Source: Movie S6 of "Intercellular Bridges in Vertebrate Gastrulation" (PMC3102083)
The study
The authors label scattered cells of living zebrafish embryos with a membrane-attached fluorescent protein and use confocal microscopy to study the shapes of epiblast cells, and the thin membrane processes they carry, around gastrulation.

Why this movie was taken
To follow membrane-attached protein in a cell with a thin process that the authors call an intercellular bridge. Embryos are wild type (AB), made mosaic by Tol2-mediated expression of mDendra2 (Dendra2 with a Lyn lipid anchor that targets it to the plasma membrane). Dendra2 is green until exposed to 405 nm light (40 s here), then red. Red is the photoconverted mDendra2; unconverted green protein is not seen in the first and last frames. Single panel, 4 still frames in sequence, live imaging with a 40x water objective. No clock is printed and the frame interval is not stated. Scale bar 25 µm (white bar in the first frame); the last frame instead has ruler ticks along the bottom, whose spacing is not stated. Display settings may differ between frames.

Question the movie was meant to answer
After photoconversion in one cell body, how is the red membrane protein distributed over time?

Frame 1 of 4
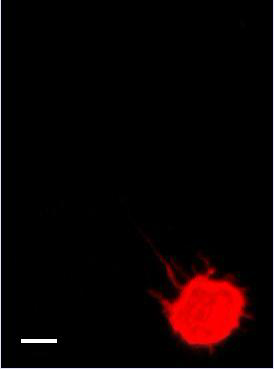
An epiblast cell in the early zebrafish embryo carries membrane-attached Dendra2 that has just been converted by 405 nm light, making this cell the source of a traceable pool of membrane protein. The Lyn lipid anchor holds Dendra2 in the inner leaflet of the plasma membrane, where such proteins generally diffuse sideways, with some cycling through vesicles. Because only pre-existing protein is converted, any later signal elsewhere must have come from this pool, barring stray conversion. The experiment asks whether that pool spreads along a thin process and, if the process is a true bridge with continuous membrane, into a second cell. A filopodium that merely touches its neighbour should keep the protein to itself.

At present the converted protein is concentrated in one rounded cell body, saturated enough that membrane and interior cannot be separated. Short, filopodium-like protrusions surround it, and one much longer process tapers away, its signal fading roughly 50 µm or more from the body. That fade could be a diffusion front, a thinning process or one leaving the focal plane; protein near the base may have diffused in or been converted directly. No partner cell is detectable, but an unconverted one would be invisible here, so the process's far end and its continuity remain unknown.

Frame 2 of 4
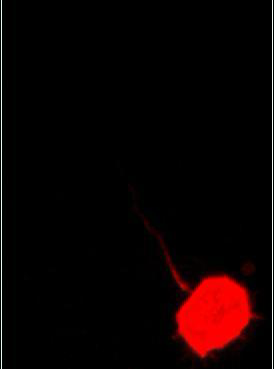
The converted Dendra2 pool now appears to reach farther along the long process, as expected if lipid-anchored protein diffuses outward along membrane continuous with the cell body. The signal can be followed about 90 µm from the body, with a trace near 100 µm, against about 50 µm before, and still declines with distance. The stretch near the base is only slightly brighter, while that 30-50 µm out has brightened more than twofold, the pattern expected of outward spread. The process itself could instead have lengthened or come better into focus, and a slightly brighter display could lift signal out of the black background. No partner cell has received detectable protein, so transfer remains unproven.

Meanwhile the cell remodels its surface: most short protrusions, including the broad one beside the process, are gone or out of plane, and the body is smoother and more angular, probably through actin turnover and cortical tension. The long process persists while bending along its course, so it seems more stable than ordinary filopodia, which suits a bridge but does not prove one. A faint round object about 11 µm across near the body is new; it could be a bleb, a released fragment, neighbouring debris or an out-of-focus part of the cell.

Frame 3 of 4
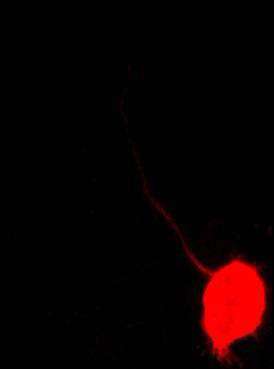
The converted Dendra2 pool now reaches still farther from its source, with faint, broken signal traceable roughly 145-160 µm along the process. The signal has dropped by about a third 10-30 µm from the body, yet risen beyond about 40 µm, so a brighter display alone cannot explain the gain. Continued lateral diffusion through continuous membrane fits well, but lengthening of the process or better focus on its far part could also contribute. No second cell body is outlined at the far end, so the protein has entered the process but is not shown to have crossed into a partner.

The cell body has elongated, and the corner on the side away from the process has become a tapered end with a tuft of fine protrusions. These could be new actin-based filopodia or retraction fibres; a shift in the body's position hints at movement, but drift is possible. The short protrusions thus turn over while the long process stays attached. The faint round object is no longer seen beside the body; with the cell now close to the field's edge, it may have dispersed, left the plane or moved out of view.

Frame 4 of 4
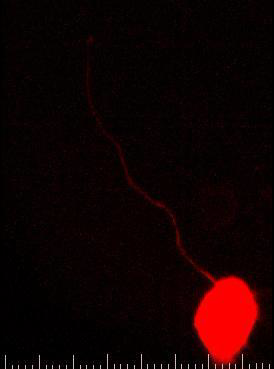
The converted Dendra2 now lines the long process continuously for about 200 µm, ending at a small bright spot. The earlier gaps were therefore probably weak or out-of-focus signal, not breaks in the membrane. Relative to the similarly sized cell body, the traced length is about a quarter greater than before. The signal is dimmer close to the body yet brighter beyond about 70 µm, so it falls off less steeply. That fits lateral diffusion filling the far membrane. The raised background points to a more sensitive display, which could reveal the faint end but would not by itself dim the near part; focus could contribute, and the process may also have lengthened. Single Lyn molecules elsewhere diffuse at about 0.8 µm²/s (PMC7563750); at that rate I estimate one to several hours to cover this distance, but no timing is given to test that.

The spot could be a swollen tip, a contact site or membrane turning out of plane. No labelled cell body lies beyond it within the field. A very faint, cell-sized ring lies beside the process nearer the source cell, without visible contact. It may be a neighbour with weak or stray signal, and the darker earlier displays could have hidden it. The movie thus shows spread along the process, not transfer into a partner.

The cell body has become smooth and teardrop-shaped, the tuft at its tapered end no longer evident, though the ruler overlaps that end. The process has gained bends, suggesting slack or displacement by unlabelled neighbours.

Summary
Lyn-anchored Dendra2 sits in the inner leaflet of the plasma membrane, so converted protein can report membrane continuous with its source cell. In frame 1 the converted protein fills one epiblast cell body, ringed by short protrusions, and fades along one long process. The traceable signal lengthens through frames 2 and 3, and in frame 4 it lines the process up to a small bright spot. Traced along its curves at the frame 1 scale, it reaches about 50, 90-100, 145-160 and 200 µm. If the ruler's major ticks are 25 µm, like the similarly divided grid in another movie of this study, magnification in frame 4 agrees within about 6%. From frame 2 onward the stretch 10-20 µm from the body dims while the far part brightens, so the profile flattens as diffusion predicts; growth and focus could add to this.

Meanwhile most short protrusions disappear and the body elongates. A tuft appears opposite the process in frame 3 but is not evident in frame 4, where the ruler overlaps that end. Only frame order is known, so no rates can be given.

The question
Partly answered. Converted membrane protein remains concentrated in the source cell body and becomes detectable progressively farther along the process (frames 1-3), reaching a terminal spot in frame 4. This fits spread through continuous membrane, with signal declining outward. A brighter display alone would not dim the near part while the far part brightens, but the black backgrounds of frames 1-3 may hide the faintest signal, and frame 4 is displayed more sensitively. The saturated body prevents measuring loss from the source, so the amount moved is unknown. In another movie of this study, a second converted cell's traceable process lengthens from roughly 40 to 90 µm in 33 min against a constant background, although that cell also divides and moves.

No frame shows converted protein clearly outlining a second cell at the process's end. A very faint, cell-sized ring lies beside the process in frame 4, without visible contact. Unconverted protein is not seen in the first and last frames, and a partner could also lie out of plane or beyond the field. The movie therefore does not show that the process is an intercellular bridge, or that protein crosses one.

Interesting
1. The long process persists while short protrusions turn over. It may have a different cytoskeleton, perhaps microtubules left from division; in zebrafish enveloping-layer cells, midzone microtubules are organised into cytokinetic bridges (PMC8034978). I am fairly sure of the persistence and unsure of the cause. Live actin and microtubule reporters, with lineage tracing from the preceding division, would test it.

2. The process ends at a bright spot in frame 4. This could be a swollen tip, a contact, a midbody-like junction or membrane turning out of plane. My confidence in any one is low. Z-stacks with a second membrane colour and a midbody marker would help; photobleaching on either side would test continuity.

3. By the frame 1 bar the body is about 50 µm across. That is larger than another converted cell in this study, about 35 µm before it divides, but within the range of bridge-bearing cells in a third movie, roughly 35-60 µm by its grid. Flattening or saturation could still inflate it. I am moderately sure the size is not itself anomalous; unsaturated volume imaging and checked pixel calibration would settle it.

